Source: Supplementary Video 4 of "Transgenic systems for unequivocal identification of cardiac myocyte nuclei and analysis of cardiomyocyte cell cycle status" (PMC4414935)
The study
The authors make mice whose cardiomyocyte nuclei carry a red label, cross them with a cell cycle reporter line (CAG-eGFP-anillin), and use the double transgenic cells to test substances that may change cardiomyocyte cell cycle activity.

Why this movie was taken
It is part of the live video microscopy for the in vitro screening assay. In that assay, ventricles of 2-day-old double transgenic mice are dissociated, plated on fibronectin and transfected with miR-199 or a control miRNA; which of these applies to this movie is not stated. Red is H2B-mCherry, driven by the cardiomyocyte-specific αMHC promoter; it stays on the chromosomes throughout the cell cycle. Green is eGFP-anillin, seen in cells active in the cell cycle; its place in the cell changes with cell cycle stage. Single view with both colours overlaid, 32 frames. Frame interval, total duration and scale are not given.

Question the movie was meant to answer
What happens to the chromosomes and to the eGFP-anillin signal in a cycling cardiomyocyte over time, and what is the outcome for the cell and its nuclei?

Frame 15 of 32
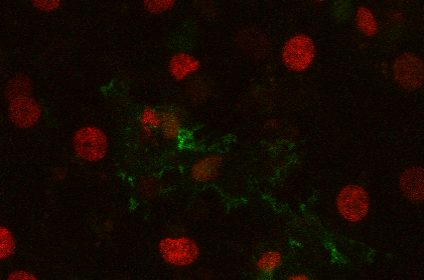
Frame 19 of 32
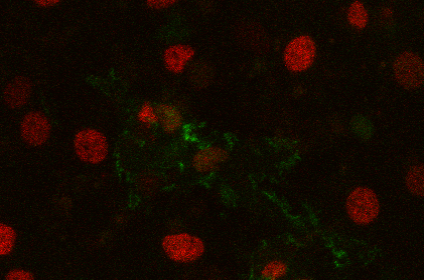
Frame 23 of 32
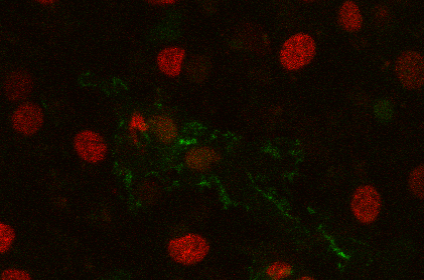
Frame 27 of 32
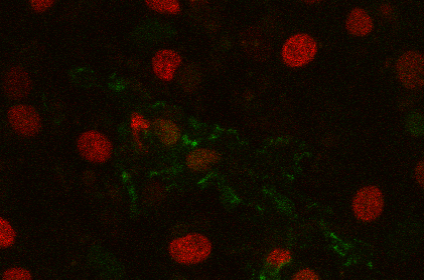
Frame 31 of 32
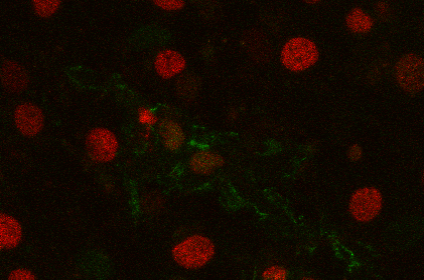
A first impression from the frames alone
Late, partial re-approach of daughter nuclei after the furrow had closed, with loss of scaffold signal. Frames: the furrow closes to a line by frame 5, the nuclei separate until about frame 14, then approach mainly over frames 20 to 22 and slowly to the end. Much anillin between them is lost around the same period, but a short bar remains. Knowledge: neonatal cardiomyocytes often binucleate, and furrow regression is one route. Inference: regression after apparent full ingression would be a late failure, different from no furrow at all; movement of two separate, adhering daughters is equally compatible.

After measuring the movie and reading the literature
Nearly split heart cell ends with two nuclei
In one filmed young mouse heart muscle cell, the dividing line seems to close, then fades from one side, and the two new nuclei drift back together, most likely leaving one cell with two nuclei, which is the outcome the authors themselves state for this movie.

The deciding tests cannot be run: the movie has no membrane marker, no depth and no test of shared cytoplasm. What follows concerns one cell.

Newborn mouse heart muscle cells often separate their chromosomes without dividing, and become cells with two nuclei. Does this movie show that failure happening late, after the cell seemed to be cut?

The observation holds in 1 of 1 dividing cell here. Two green furrows meet by frame 5. The nuclei part from 44 px to 58.8 px in frames 12-17, come together quickly at frames 19-22 and end at 38.6 px, closer than they began. A second localiser agrees, the drift-corrected motions oppose, and focus is steady. Green between the nuclei falls about five-fold, leaving an off-centre bar; green elsewhere in the field also declines, so some of this loss is general.

The first reader missed one step. The boundary breaks from one flank at frames 12-13, before the nuclei return. A dark gap hardly replaces it: 0-3 of 41 positions after frame 11. The dividing cell of Video 2 shows 9-32 from frame 19 on, and the binucleating cell of Video 3 shows none in 9 of 9 frames. This cell resembles the latter.

Three results weaken the case. At a looser threshold, up to 19 of 41 positions are dim at frames 16-20, and the flanks beyond 20 px stay partly dark until about frame 24. Video 2 has a darker black level and stops before the time at which the nuclei return here. Unrelated neighbours change distance by as much as these nuclei do.

Late furrow regression remains the best account. One shared cell at the end is likely (0.78); deep closure followed by regression is less secure (0.6). Two adhering daughters remain possible (0.18). Why the boundary fails, and what moves the nuclei, is untested.

The paper states that Videos 3 and 4 show binucleation. The passages read do not describe the closure or the return, and Fig. 8 shows fixed images and counts. Late re-approach is seen in 0 of the 2 other comparable movies; Video 3 reaches two nuclei early, without visible pinching.

The kind of event is known. Rat cardiomyocytes are described as binucleating by abscission failure with misplaced anillin (PMC5567176), and human hepatocytes have been filmed regressing after full ingression (PMC11090133). What is left is the timed order in a single mouse cell: an illustration, not a discovery.

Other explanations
1. Two separate, adhering daughters that slide together (about 0.18). For: no membrane marker; unrelated neighbours move by similar amounts; anillin leaves the cortex in normal exit; dim zone at frames 16-20. Against: strict gap count 0-3 of 41 after frame 11, boundary lost before approach, authors' label. 
2. Binucleation by a furrow that never closed through the cell's depth (about 0.2; same outcome, different route). For: single plane, flat cell, a dark hole beside the furrow in frames 4-23. Against: both flanks sweep inward and meet. 
3. Drift, focus or tracking artefact (below 0.03 for the approach): two localisers agree, motions oppose, focus steady. Bright debris touching the upper nucleus may bias it by a few px. 
4. Overlying or underlying cell supplying the filling green (about 0.05 as the reason for the absent gap): dim out-of-focus nuclei are present; not excluded. 
Rivals 1 and 4 overlap.

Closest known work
Nearest opened, same cell type: PMC5567176 (passages). Rat neonatal cardiomyocytes binucleate "due to failure in completing abscission", form contractile rings, and show misplaced anillin near the midbody. Differs: rat, fixed tissue, no time course. 
Nearest opened, same sequence: PMC11090133 (passages). Human hepatocytes ingress, form a midbody, then the membrane detaches and regresses while anillin stays on the midbody. Differs: cell type, species, membrane and tubulin markers. It says rodent cardiomyocyte ingression is slow or absent (Engel 2006, Leone 2018; not opened) but also that mouse cardiomyocytes abort cytokinesis late. It lists Hesse et al. 2018 (shares M. Hesse and B.K. Fleischmann by name in that reference), "Midbody positioning and distance between daughter nuclei enable unequivocal identification of cardiomyocyte cell division in mice"; not opened, title only, and its title names the two features measured here. 
PMC10077484 (passages): Aurora B midbody position marks dividing cardiomyocytes. PMC8880351 (passages): time-lapse of binucleation in human stem cell cardiomyocytes; no furrow regression in passages read. 
Left as new: only the timed order in one living mouse cardiomyocyte (boundary loss, then nuclear return 6-7 frames later).

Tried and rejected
Drift: rejected, drift-corrected motions oppose. Focus change: not supported, sharpness and intensity of 5-7 neighbours steady. Nuclear growth as the cause of the smaller gap: rejected. Neighbour pairs as a null: came out against me, changes of up to 28 px do not separate one cell from two. Gap test at several thresholds: separates MOESM2 from this cell at strict thresholds, but not cleanly at the loosest one in frames 16-20. Far green was measured to test whether the loss is local: partly general. First line profiles were noisy and not used. MOESM3 tracking after about frame 10 is invalid because masks merge. Ten searches found no openly readable live cardiomyocyte record of regression after full ingression; this is not proof of absence.

